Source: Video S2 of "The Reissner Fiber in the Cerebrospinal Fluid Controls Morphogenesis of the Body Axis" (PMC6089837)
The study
The authors use CRISPR/Cas9 to mutate zebrafish scospondin, the gene for SCO-spondin, the secreted protein that assembles into the Reissner fiber, a thread in the cerebrospinal fluid (CSF). They examine body shape, cilia and CSF in the embryos.

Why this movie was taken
To follow CSF in the central canal of the spinal cord. Exogenous 20 nm yellow-green fluorescent beads were injected into the hindbrain ventricle of paralysed embryos at 30 hours post-fertilization; bright spots report bead signal. Three stacked side-view panels, labelled: top, control sibling (of icm15 mutants); middle, scospondin icm13/icm13 (frameshift, predicted null); bottom, scospondin icm15/icm15 (five extra amino acids in the EMI domain). Rostral is left, dorsal is up. Spinning disk confocal, trunk segments 10 to 14, 10 frames per second for 30 s, played in real time. Scale bar 10 µm.

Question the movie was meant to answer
How do the beads move at different dorso-ventral levels of the central canal, and how does this compare between the three genotypes?

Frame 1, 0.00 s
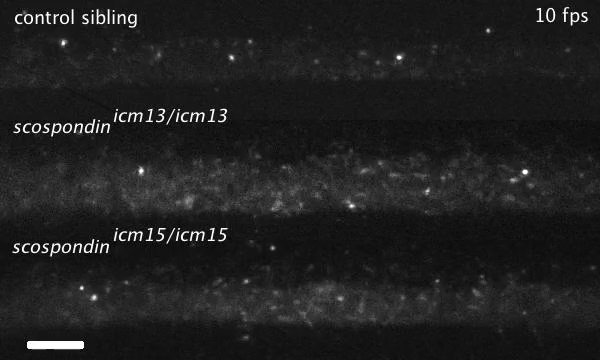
The central canal is the narrow, CSF-filled lumen of the spinal cord, lined by neuroepithelial cells and, ventrally, the floor plate. In other studies of zebrafish at this age, motile cilia, densest ventrally and tilted caudally, drive CSF toward the tail along the floor. Because the canal is closed at its caudal end, fluid returns rostrally along the dorsal side. SCO-spondin, secreted by the subcommissural organ and floor plate, normally assembles into the Reissner fiber, which runs through this fluid. The mutants therefore test whether ciliary flow persists when fiber assembly is disrupted. Paralysis removes muscle contractions, which would otherwise push CSF along the canal.

In all three embryos, beads injected into the hindbrain ventricle have already reached trunk segments 10 to 14, so the lumen is open to transport that far even in both mutants. They fill a continuous band roughly 7 to 10 µm tall as dim haze, with brighter points that are probably bead clusters. Short streaks along the canal axis in icm13 hint at movement during the exposure, but one frame gives no direction. The control's fainter haze may only mean that fewer beads were delivered. Isolated spots dorsal to the band may be beads stuck in tissue.

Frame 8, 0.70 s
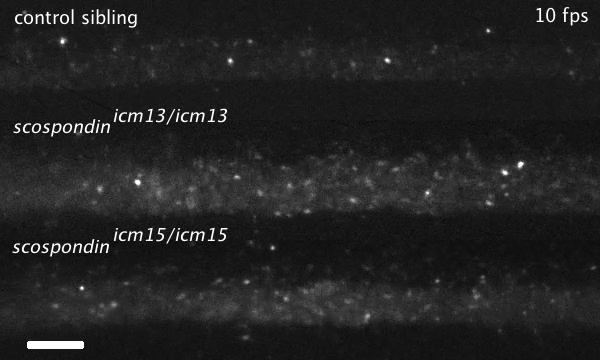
CSF in the dorsal half of the canal is flowing toward the head, and it does so with or without normal SCO-spondin. A bright control bead cluster there drifts about 2 µm rostrally in 0.7 s, roughly 3 µm/s. In both mutants, trackable dorsal-to-middle spots also drift rostrally by a similar order. This fits the return limb of a cilia-driven circulation, since paralysis rules out muscle pumping.

Ventral flow is harder to follow bead by bead, because bright ventral icm13 spots mostly jitter and one icm15 cluster sinks, then fades before a similar spot appears farther caudally. Taken together, however, the dim ventral beads of both mutants already shift tailward by several micrometres per second. The control has too few ventral beads to call.

In icm13, one cluster moves about 2 µm ventrally, mainly across the canal, probably through diffusion or ciliary stirring. Single 20 nm beads diffuse too fast to follow and probably make up the haze. Isolated spots dorsal to the lumen stay fixed, supporting beads stuck to tissue.

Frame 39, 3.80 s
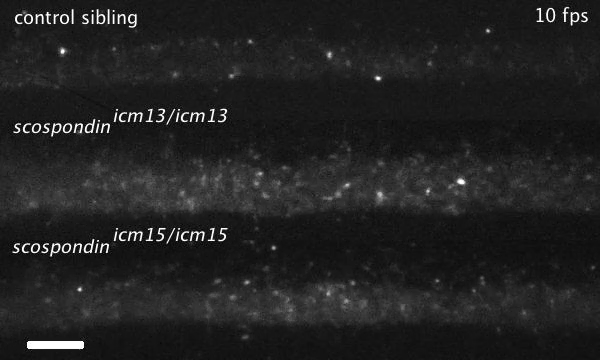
Both limbs of the CSF circulation now show in single bead clusters of the predicted null icm13, so bidirectional flow does not require the Reissner fiber. Near the canal roof, its brightest cluster lingers, then sinks and travels headward, about 10 µm in all. Leaving the wall, where viscous drag slows fluid, probably explains the speed-up. Meanwhile a rostral cluster sinks and runs about 4 µm tailward along the floor, as expected from caudally tilted ventral cilia.

In the control, the flow also recirculates locally. One cluster repeatedly shifts 3–4 µm between mid-canal and floor with little net axial progress, while another probably drifts headward, then returns tailward near the floor. Eddies around beating cilia could explain both.

In icm15, no single ventral cluster is bright enough to follow far, but the dim beads together drift tailward ventrally, at roughly 4 µm/s, and headward dorsally, at roughly 3 µm/s. This allele therefore shows both limbs too. Its rostral dorsal spot barely moves although beads at that height travel, so it is probably attached.

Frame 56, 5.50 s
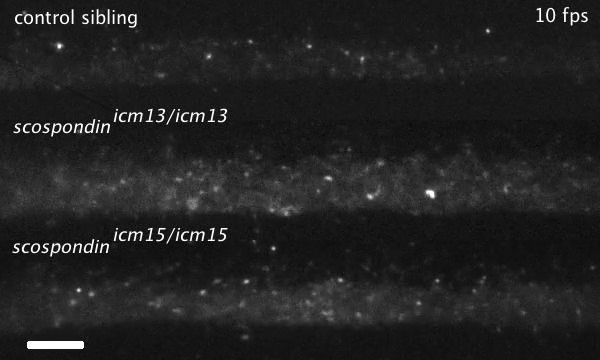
CSF in the control central canal now shows both flow limbs through a single bead cluster. Near the floor, the cluster moves about 2.5 µm tailward in 0.3 s. It then rises 3–4 µm and turns headward, covering about 6 µm in the next 1.4 s. Its direction follows its height, as expected where cilia push ventral fluid tailward and fluid returns dorsally. Diffusion or ciliary stirring probably carries it between limbs.

The control cluster I earlier placed in a local eddy also climbs from the floor and now gains nearly 3 µm headward, so exchange between opposing limbs explains it at least as well.

In icm13, a bright floor cluster runs about 9 µm tailward in 1.1 s, then spreads or breaks up, while the brightest mid-canal cluster drifts irregularly headward by about 5 µm. Ventral propulsion therefore remains strong in the predicted null.

In icm15, the dorsal beads keep drifting headward and the dim ventral beads still trend tailward, but only weakly in this short interval. Its rostral dorsal spot still barely moves, strengthening the case for attachment.

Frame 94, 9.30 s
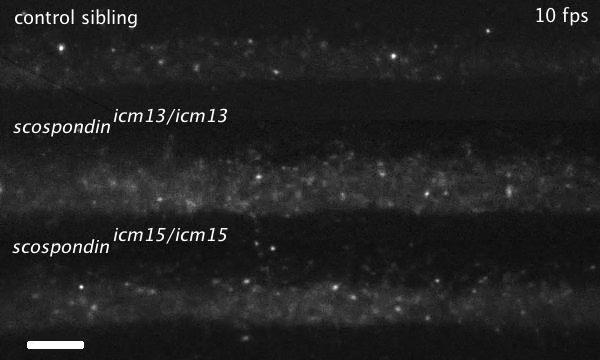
In the control, CSF carries one bead cluster through most of a circuit between the two limbs, so fluid at different heights exchanges over only a few micrometres. It sinks to the floor, travels about 8 µm tailward in roughly 2 s, then rises and turns back headward by nearly 3 µm. Ciliary stirring plus diffusion probably moves it across the canal.

In icm13, a mid-dorsal cluster drifts about 12 µm headward, so return flow persists without the fiber. It covers about 9 µm in the first 1.3 s, then slows sharply at nearly the same height. Headward speed therefore also varies along the canal, with depth or over time, perhaps through local eddies. The brightest cluster switches limbs: it sinks to the floor, dawdles for about a second, then rides the ventral stream, ending about 6 µm tailward by 7.7 s before it becomes untrackable.

In icm15, a cluster lingers at the roof, then sinks slightly and starts headward, suggesting release from slow or adhesive wall contact. The dim ventral beads together drift tailward at roughly 3 µm/s, opposite to the dorsal beads.

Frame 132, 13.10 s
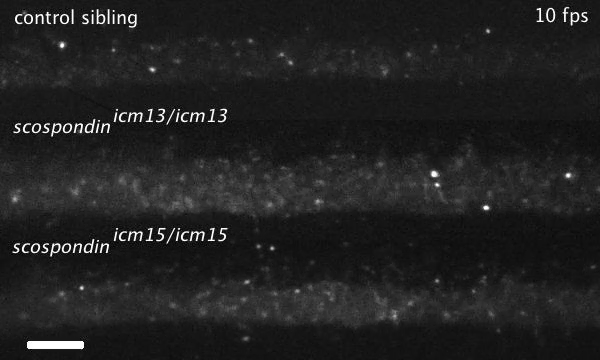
CSF carries beads along both limbs of the circulation in every genotype. In icm15, the ventral limb now shows in single clusters as well as in the haze: between 11.2 and 11.8 s, three in the ventral half all shift tailward, by about 1 to 6 µm. Matching across that gap is provisional, and the dim ventral beads drift tailward only slowly here. A roof cluster drifts headward about 7 µm.

In icm13, two clusters at similar dorsal heights drift headward at about 5 and 2 µm/s, so speed again varies beyond height alone. The faster briefly resolves into several spots, perhaps a loose aggregate turning or breaking up. Another spot, somewhat below mid-canal, had stayed fixed to within about 0.2 µm along the canal since the start, then works loose near 12.3 s, drops over 1 µm and edges tailward. Free clusters at that height wander far more, so it was probably tethered, perhaps to a cilium or the side wall, and has now been released.

In the control, one cluster moves headward when higher and tailward after sinking, then repeats the cycle, although its last tailward step is faint. Height-dependent flow thus appears similar with and without normal SCO-spondin.

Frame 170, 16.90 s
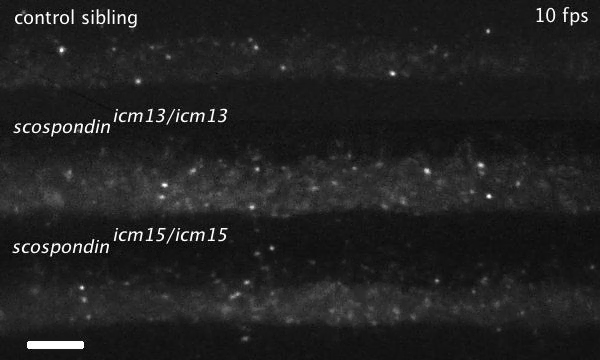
CSF in icm13 passes a bead cluster from one limb to the other, so the predicted null, like the control, exchanges fluid between its opposing streams. A bright floor cluster moves about 1.5 µm tailward, then another 4 µm in 0.7 s while rising 3 µm. It then turns headward in the dorsal half and covers about 7 µm in 2 s. A second cluster creeps tailward as it sinks toward mid-canal, then rises, moves about 3 µm headward and stalls, probably near the height where the streams cancel.

In the control, one cluster rises 3–4 µm from the ventral half and edges headward, then sinks and travels about 5 µm tailward in 1.3 s. Another sinks to the floor yet ends about 2.5 µm headward, perhaps in an eddy among cilia, so height does not predict every step. A rostral control cluster shifts less than 1 µm, suggesting attachment.

In icm15, a ventral cluster in the rostral canal runs about 5–6 µm tailward between 13.8 and 14.6 s, near 7 µm/s, while dorsal beads drift headward. This is its first clear single-cluster evidence of a driven ventral stream. The attached spots persist.

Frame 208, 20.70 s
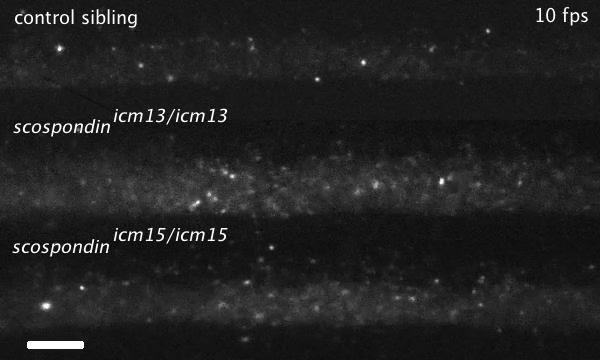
CSF in icm15 now reverses direction with height within one distinctive bead cluster. A large aggregate enters along the floor of the rostral canal at about 17.6 s, runs about 11 µm tailward in 1.3 s, and slows near the floor. It then rises about 2.5 µm and turns headward, covering about 4 µm in half a second before slowing in mid-canal. It dims briefly at the turn, probably by leaving focus. At roughly 8 µm/s, its first run confirms a strong ventral stream, so this allele appears to retain cilia-driven circulation.

In the control, both streams run together: one floor cluster drifts about 6 µm tailward, while another rises from the ventral half and drifts about 4–5 µm headward. A third rides the floor stream about 5 µm tailward, then stops abruptly at 20.1 s and stays there, probably caught on the floor plate or a cilium.

In icm13, a dorsal cluster travels about 10 µm headward in 1.3 s, slows as it sinks to mid-canal, then steps back tailward. A roof cluster lingers, sinks and moves about 6 µm headward before stalling mid-canal, where opposing flows probably nearly cancel.

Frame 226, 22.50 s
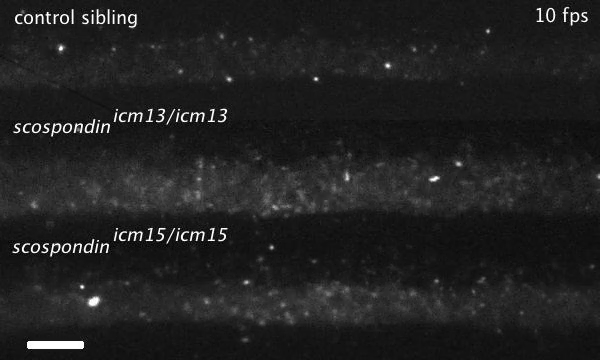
Bead transport in icm15 again shows a driven ventral stream. The large aggregate, which had slowed in mid-canal, sinks about 2 µm and runs 11–12 µm tailward in 1.5 s. It rises again late in that run, then reverses about 3 µm headward in 0.3 s. This second loop supports height-dependent flow with abnormal SCO-spondin, although the turn lags the climb slightly, perhaps because eddies shift the reversal level.

In the control, ventral CSF carries one cluster about 10 µm tailward along the floor, at roughly 5 µm/s. A mid-canal cluster first hovers, then sinks and moves about 5 µm tailward. The cluster that stopped on the floor has not moved again while others pass along the same stream, so it is now probably attached or trapped beside cilia.

In icm13, neighbouring groups separate: dorsal spots drift about 4 µm headward while ventral ones probably move 7 µm tailward, as expected from shear between opposing streams. Two mid-canal clusters mostly hover, consistent with near-zero axial flow there, and a roof cluster creeps headward.

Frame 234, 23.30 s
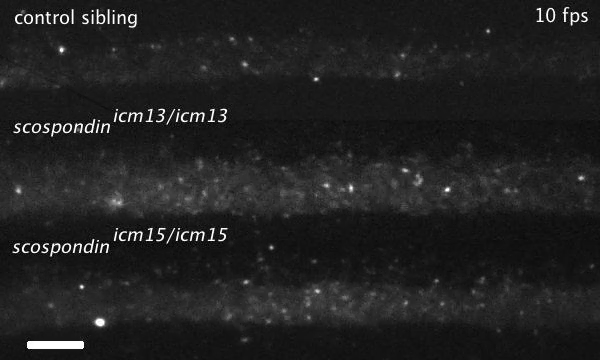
Height across the canal again sets how CSF carries beads, but the icm15 aggregate shows that reaching the floor does not guarantee a fast run. It first edges headward, then sinks about 3.5 µm within 0.3 s and creeps only about 1 µm tailward along the floor, far slower than its previous run. Drag near the floor plate, or contact with cilia, probably slows so large an aggregate, even though direction still fits the ventral stream.

In the control, a floor cluster moves nearly 3 µm tailward while rising by a similar amount, and a mid-canal cluster sinks and shifts 1.5 µm tailward. The fixed floor spot stays put, strengthening the case for attachment or trapping.

In icm13, the bright dorsal cluster runs about 4.5 µm headward in 0.5 s, then becomes hard to match as several spots appear. The roof cluster sinks over 4 µm and only then drifts headward, again suggesting release from slow wall fluid. A rostral ventral cluster brightens, then spreads, perhaps by loosening or leaving focus.

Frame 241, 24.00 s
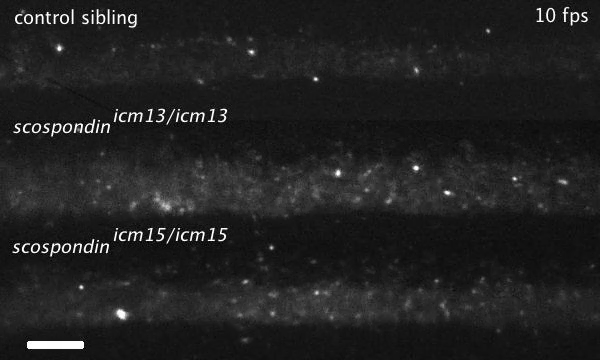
Ventral CSF in icm15 carries the large aggregate quickly again once it leaves the floor, supporting the idea that drag or ciliary contact held it there. It first climbs over 2 µm with almost no axial progress, then runs about 3 µm tailward in 0.3 s, slows near mid-canal and begins to sink. Beating cilia probably lifted it, though the frames do not resolve them.

In icm13, a loose ventral group travels roughly 8 µm tailward in 0.7 s, repeatedly spreading and regathering. The rostral group that I thought was loosening or leaving focus was probably being carried along this stream. A cluster just above mid-canal simultaneously drifts about 3 µm headward; another rises nearly 3 µm, gains 2 µm headward, then hovers.

In the control, a ventral cluster moves about 3 µm tailward. One rising from mid-canal first edges headward, then tailward despite its greater height, again suggesting local stirring. Both streams thus persist in the predicted null.

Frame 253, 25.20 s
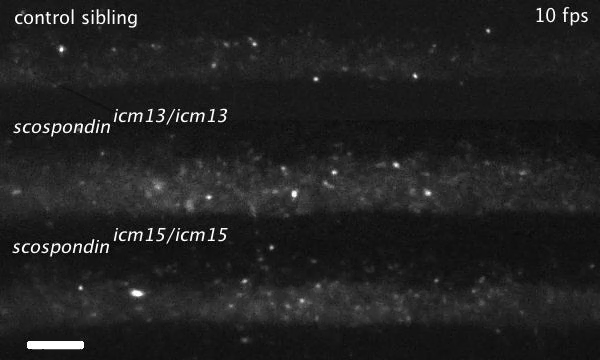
Height continues to set the direction of CSF transport in icm15. The large aggregate runs about 5 µm tailward in the ventral half within 0.4 s, rises nearly 2 µm, and turns headward once it reaches mid-canal. It drifts another 1–2 µm that way as it climbs into the dorsal half. It has therefore not kept sinking, as its last position suggested. Here the reversal coincides with the climb, supporting two opposing streams despite abnormal SCO-spondin.

In icm13, the loose ventral group moves roughly 6 µm tailward, becomes an upright streak and splits. Its lower part stalls while its upper part probably shifts headward, as expected from shear. Another cluster, if matched correctly, travels about 8 µm headward even while sinking just below mid-canal, so the reversal level probably varies locally. A dorsal cluster drifts 3–4 µm headward.

In the control, one cluster sinks to the floor and then barely moves, probably slowed by wall drag or cilia, while another creeps tailward there and probably rises over 2 µm.

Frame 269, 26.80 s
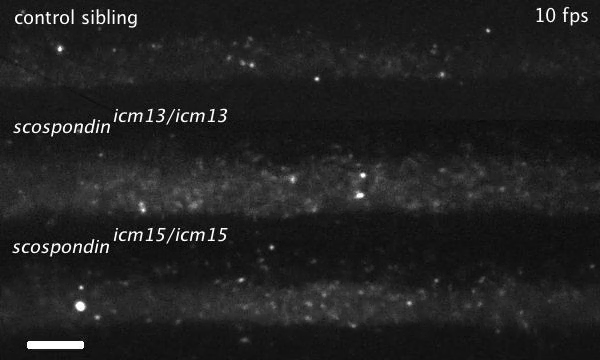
CSF in icm13 now carries two bead clusters past each other in opposite directions, so the predicted null keeps closely spaced opposing streams. A dorsal cluster drifts about 6 µm headward. The brightest ventral cluster, if it is the same one throughout, bobs up and down and travels about 11 µm tailward, 4 µm of it in the last 0.3 s. They end one above the other, only 3–4 µm apart.

In icm15, the dorsal stream carries the large aggregate about 9 µm headward in 1.1 s, near 8 µm/s. It then sinks about 2 µm and almost stops at mid-canal, as expected near the reversal level. It passes just beneath the rostral dorsal spot, which stays put, so that spot is probably attached rather than in stagnant fluid.

In the control, a floor cluster barely moves for 0.5 s, then rises about 2 µm and runs roughly 4 µm tailward, again suggesting release from wall drag or ciliary contact. Another cluster sinks nearly 4 µm with little axial progress, probably through stirring.

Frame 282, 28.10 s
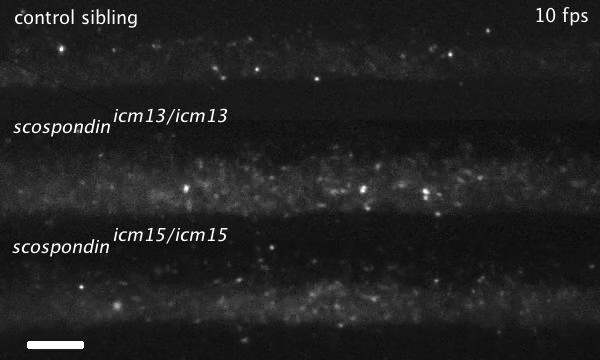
CSF in icm13 hands bead clusters over according to height. The brightest ventral cluster keeps riding the tailward stream, covering about 11 µm in 1.3 s. The dorsal cluster above it first drifts about 2 µm headward while sinking, then, if matched correctly, is drawn back to its starting axial position once near mid-canal. A rostral floor group runs about 8 µm tailward in 0.6 s, then rises some 4 µm and nearly stops, wavering by 1–2 µm where the streams probably cancel.

In icm15, the large aggregate sinks about 3 µm from mid-canal and re-enters the ventral stream, moving nearly 7 µm tailward overall. It then lifts about 2 µm off the floor and stalls at mid-canal. It dims as it rises, probably by drifting out of focus, though shedding beads is possible.

In the control, one cluster climbs over 3 µm into the dorsal half yet edges 1.5 µm tailward, so local stirring can outweigh the return flow. Circulation thus persists in both mutants.

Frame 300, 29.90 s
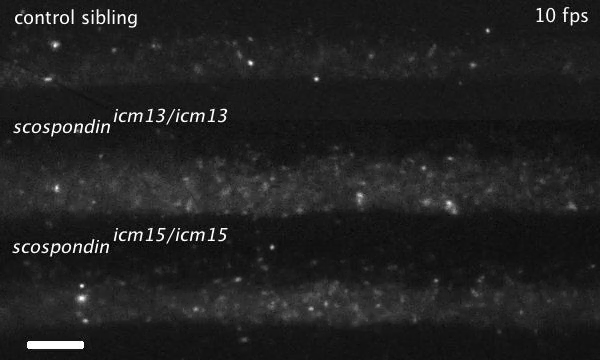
CSF in icm15 returns the large aggregate to the headward stream, as expected when a bead climbs out of the ventral flow. After hovering near mid-canal, it rises over 1 µm and drifts about 6 µm headward, mostly at a steady 4–5 µm/s. It regains only part of its brightness, so lost focus probably explains some of its earlier dimming, but shedding of beads cannot be excluded.

In icm13, a cluster just above mid-canal runs about 6 µm headward in 0.6 s, then stalls. A ventral group moves nearly 3 µm tailward, backs up about 3 µm, then stretches obliquely and resumes tailward. Its lower part leads, fitting faster flow near the floor. The brief reversal despite its ventral position suggests an eddy around cilia.

In the control, a floor cluster travels almost 6 µm tailward in 1.2 s. Another sinks and gains about 4 µm tailward in 0.6 s, then stalls. A third climbs over 2 µm from the ventral half to above mid-canal and drifts about 3 µm headward, showing the return limb.

To the end, all three genotypes show opposing dorsal and ventral streams with local stirring, though tracks this sparse cannot exclude modest speed differences.

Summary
Ciliary beating probably drives tailward CSF flow along the canal floor, and the closed caudal end returns fluid headward dorsally [PMC6989091]. Paralysis excludes muscle pumping, but the frames do not resolve cilia. Headward dorsal drift appears in all three embryos by 0.7 s. Tailward ventral drift of the dim beads is already detectable in both mutants by 0.7 s. Single clusters show it in icm13 by 3.8 s and in the control by 5.5 s. In icm15 one runs tailward from 13.8 s, before a large aggregate enters along the floor at 17.6 s.

Clusters cross between streams, probably by diffusion and ciliary stirring, and usually change direction with height: a control cluster by 5.5 s and another by 9.3 s, an icm13 cluster by 16.9 s, and the icm15 aggregate repeatedly from 17.6 to 29.9 s. Clear runs reach 5–9 µm/s. Many clusters slow where the streams probably cancel, or near the walls, where drag or contact acts. Both streams persist to 29.9 s.

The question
In all three genotypes, ventral beads mostly move tailward, dorsal beads mostly move headward, and beads between them often hover or reverse. Averaged over the movie, drift peaks at roughly 2 µm/s tailward and 2.5 headward in the control, 5 each way in icm13, and 3 each way in icm15. It reverses about 35–45% of the way up from the floor in each. Bidirectional transport therefore survives in both mutants, which lack the fiber; icm15 still makes SCO-spondin in the floor plate [PMC7591253].

The movie answers direction clearly but compares speeds only partly. The control has few beads, which makes its averages uncertain, although its floor clusters run at about 5 µm/s. The icm13 canal is also taller. Wild-type embryos in later work reach about 4.8 µm/s each way [PMC6989091]. With one embryo per genotype, these differences cannot be assigned to the mutations. The movie does not show the fiber itself.

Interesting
1. Clusters switch streams within seconds. Such exchange could mix CSF signals across the canal. Combined with opposing flow, it should make net axial spread much slower than a straight ride on the stream but faster than pure diffusion, as modelled for this canal [PMC6989091]. I am fairly sure of the switching, less of its cause. Dye-spreading measurements, with and without motile cilia, would test this.

2. Clusters at similar heights move at different speeds, and some oppose the local stream (16.9, 24.0, 28.1 s). Local eddies or patchy ciliary beating could explain this, as could position across the canal's width. Recirculation of this kind is reported in wild-type canals [PMC6989091]. Confidence is moderate; imaging labelled cilia and beads together in three dimensions would help.

3. Some clusters are caught or let go. A control cluster riding the floor stream stops abruptly at 20.1 s and stays fixed to the end. An icm13 spot below mid-canal stays fixed for 12 s, then loosens and sinks. The icm15 aggregate slows on the floor at 23.3 s and then leaves. Floor plate or cilia may capture particles. The stops and releases are clear, but adhesion is a guess. Beads of different size and coating, tracked beside labelled cilia, could separate adhesion from drag.

